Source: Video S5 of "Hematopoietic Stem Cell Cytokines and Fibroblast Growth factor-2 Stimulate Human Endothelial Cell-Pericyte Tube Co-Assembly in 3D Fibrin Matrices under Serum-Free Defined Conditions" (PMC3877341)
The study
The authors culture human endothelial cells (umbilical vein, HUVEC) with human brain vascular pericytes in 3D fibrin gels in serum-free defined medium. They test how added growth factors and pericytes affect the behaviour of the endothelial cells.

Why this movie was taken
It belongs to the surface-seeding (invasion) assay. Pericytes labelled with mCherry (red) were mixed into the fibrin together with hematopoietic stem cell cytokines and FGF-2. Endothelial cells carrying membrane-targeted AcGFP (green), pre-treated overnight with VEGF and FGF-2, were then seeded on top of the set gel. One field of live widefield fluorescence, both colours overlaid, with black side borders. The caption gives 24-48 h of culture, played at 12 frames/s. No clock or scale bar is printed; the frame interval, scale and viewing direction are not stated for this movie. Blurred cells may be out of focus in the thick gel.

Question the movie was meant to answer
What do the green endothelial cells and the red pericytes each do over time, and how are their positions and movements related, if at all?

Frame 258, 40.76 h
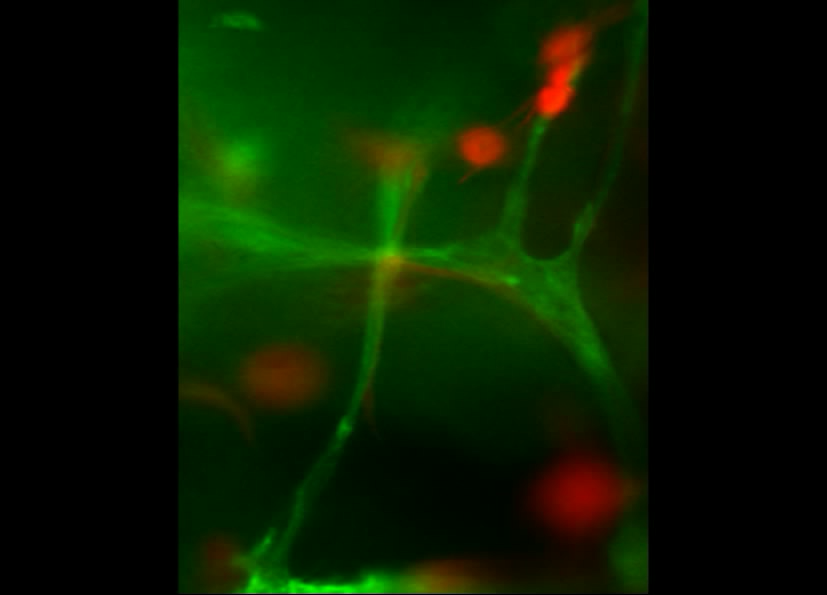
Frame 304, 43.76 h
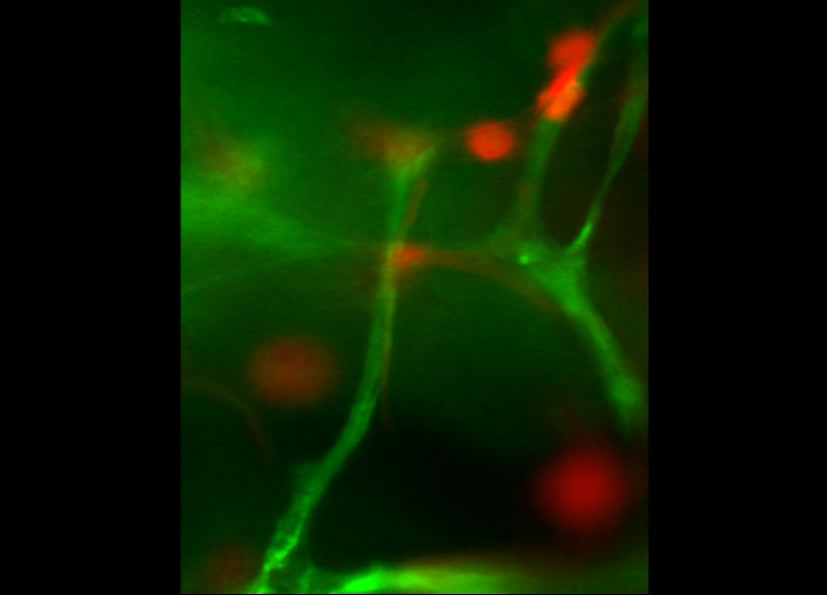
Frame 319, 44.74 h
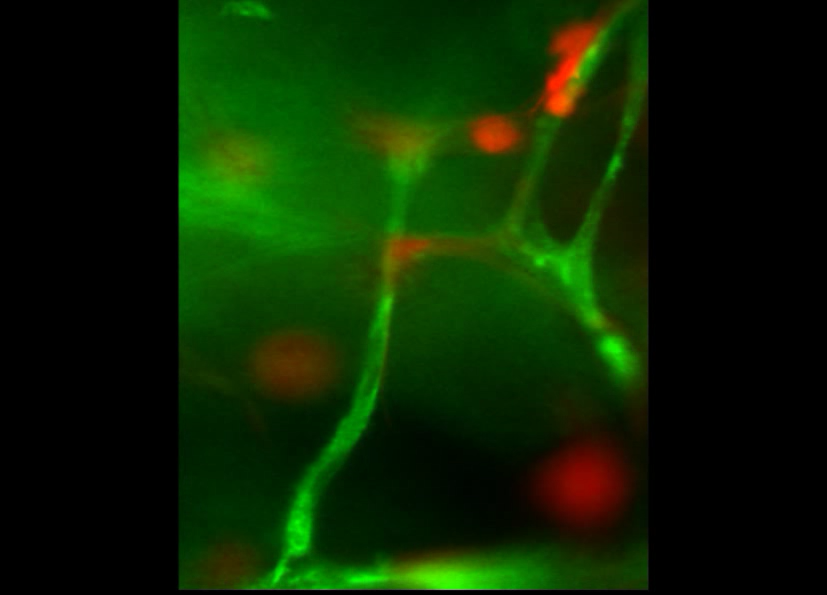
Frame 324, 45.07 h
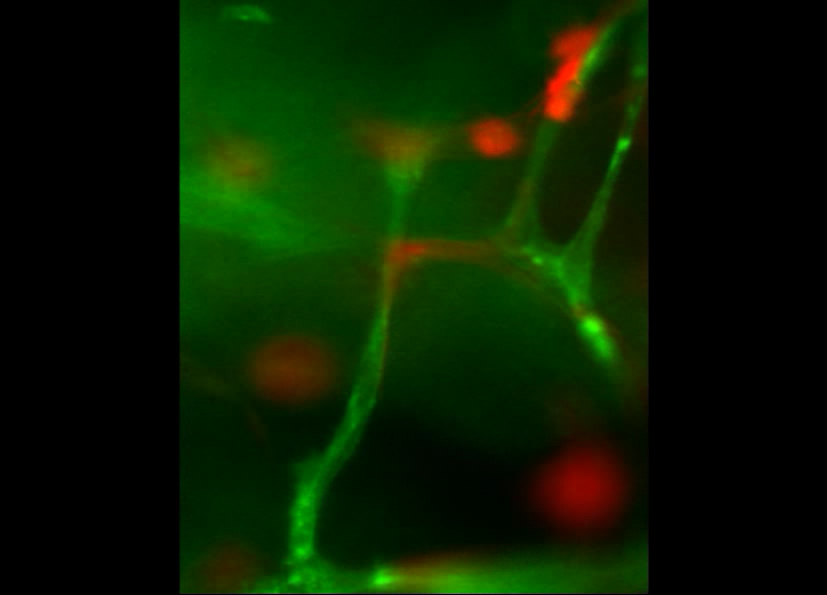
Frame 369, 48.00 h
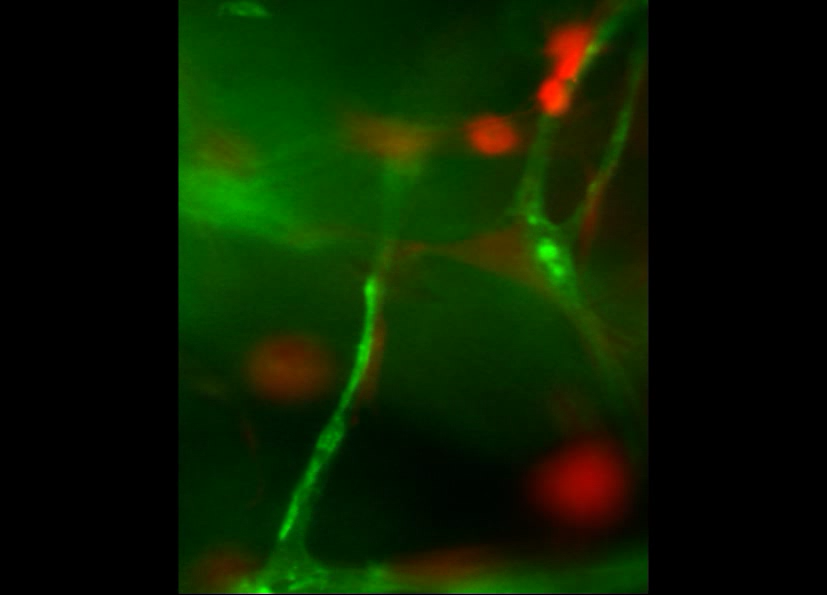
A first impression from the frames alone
A pericyte becomes the main cell spanning a gap left by endothelium, like a pericyte-only bridge. Seen: the bridge was strongly AcGFP-labelled from about 33.5 h, but by 43.76 h it is mainly an mCherry strand, and by 46.6-48 h a broad mCherry triangle fills it against the hub with little AcGFP. Established: pericyte bridges and empty basement-membrane strands between capillaries are described in vivo, often attributed to vessel regression. Inference: such a bridge may form here within hours because endothelial cells migrate away, without a lumenised vessel first regressing. It could hold a matrix channel open for later re-entry. Faint endothelial membrane could still be present.

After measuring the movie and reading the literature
Pericyte stays when the endothelial branch pulls out
In this movie a pericyte grew along a new endothelial branch while it was still there, and when the endothelial cells drew back about five hours later the pericyte was left spanning the gap almost alone, as described for regressing vessels in animals.

What cannot be tested comes first: these widefield movies show no depth, matrix, basement membrane, lumen or cell death, so whether a channel is held open, and why the endothelium leaves, stay open.

The first reader saw one bridge between two endothelial sprouts change from green to red late in Video S5. That is real. Mid-bridge green falls from 117 grey levels at 36 h to 22 at 44 h and 12 at 48 h; pericyte red rises from 21 to about 45 by 40-42 h, peaks at 63 and is still 43 at the end. Near the crossing green reaches background. Colour bleed is a few percent or less, and hub and lower sprout brighten over the same hours.

The order is the useful addition. From about 38 h a process grows from the pericyte at the crossing along a bridge that is still green, nearing the hub by about 41 h. Green then goes from the crossing toward the hub between 43 and 47 h. The pericyte is left behind; it does not fill an emptied gap. Endothelial retraction is inferred from the direction of loss.

I followed five withdrawing branches, chosen by eye. Three had a pericyte alongside beforehand: the S5 bridge and an S4 arc left a pericyte strand, while an S3 tube did so only at its upper end. Two had none alongside, the left half of the S5 strand and a strand in S6, and left no bridge. That pattern fits, but five is few and it is not a census. S1 and S2 were not searched closely.

Some results cut the other way. Green was already fading before the red arrived, and two branches withdrew with no pericyte, so the pericyte is not needed for withdrawal. The S4 and S3 strands are temporary, against a lasting scaffold. A sprout segment beside a red process dimmed at 46 h and was refilled by green at 48 h, a hint of reuse, but it was never shown empty. About a tenth of the green remains on the bridge, so a thin tube is not excluded.

Figure 11 is this field, and its 44 h panel already shows the red strand without remark; Figs 9, 10 and 12, the other figures of this assay, do not address it. The outcome is known in living tissue: endothelial cells migrate out of a branch, 'leaving only basement membrane and pericyte(s) behind', and regression is one proposed origin of bridging pericytes. What is added is a timed two-colour view without blood flow, a modest new case.

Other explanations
(a) A thin continuous endothelial tube persists inside the red bridge: about 15%. For: about 10% residual on the box measure, residue near the hub, hazy background. Against: columns at x 430-450 reach the empty-band level and loss is progressive toward the hub.
(b) Green leaves focus or bleaches: about 4%. Against: hub and sprout brighten, red on the bridge stays sharp.
(c) The pericyte helps displace the endothelium (a contributing cause, may coexist with the main explanation): about 10%. For: it comes first; green falls 117 to 42 while it advances. Against: green was already falling before red came, and two branches withdrew with no pericyte alongside. I withdraw my earlier argument that the lower sprout did not lose green beside a red process: its y 280-320 segment did dip, 58 at 44 h to 22 at 46 h, then refilled.
(d) Pericyte bridges a gap only after the endothelium has left: under 3%. Against: red onset precedes green loss; red already present in S4 frame 1.
(e) Colour bleed-through or misregistration: under 1%.

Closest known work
Nearest: PMC4401640 (passages opened). Developmental vessel regression in mouse retina and zebrafish by endothelial migration, final step 'leaving only basement membrane and pericyte(s) behind'. Same: endothelium retracts from a branch and pericyte remains. Differs: flow-driven, lumenised, in vivo. Left as new: timed two-colour filming in a culture without flow, with the pericyte arriving before the withdrawal.
PMC12321763 (passages opened): review of bridging pericytes; regression, migration, detachment and nanotube origins; triangular 'delta' cells at strand bases. Same end shape; brain, mostly fixed tissue.
PMC3877341 (source, passages opened): same culture and field; withdrawal not discussed.
PMC11219904 (passages opened): same kind of culture; keyword search showed no withdrawal result.
PMC11406265 (passages opened): pericyte processes extend over uncovered endothelium after injury; not a pericyte-only bridge.
PMC6863948 (not opened, abstract opening only): new sprouting favoured over reuse of abandoned vessels.

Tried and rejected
Bleed-through, bleaching, gross defocus, drift and duplicate frames do not explain it. 'Pericyte enters after the endothelium leaves' rejected by onset order. 'S3 is a full repeat' rejected on measuring: only the upper end turned red. 'The lower sprout is an unaffected control beside a red process' withdrawn for its upper segment. Lasting held-open channel: no test, and S3/S4 strands break up. Two scripts stopped early; the missing parts were rerun in checks.

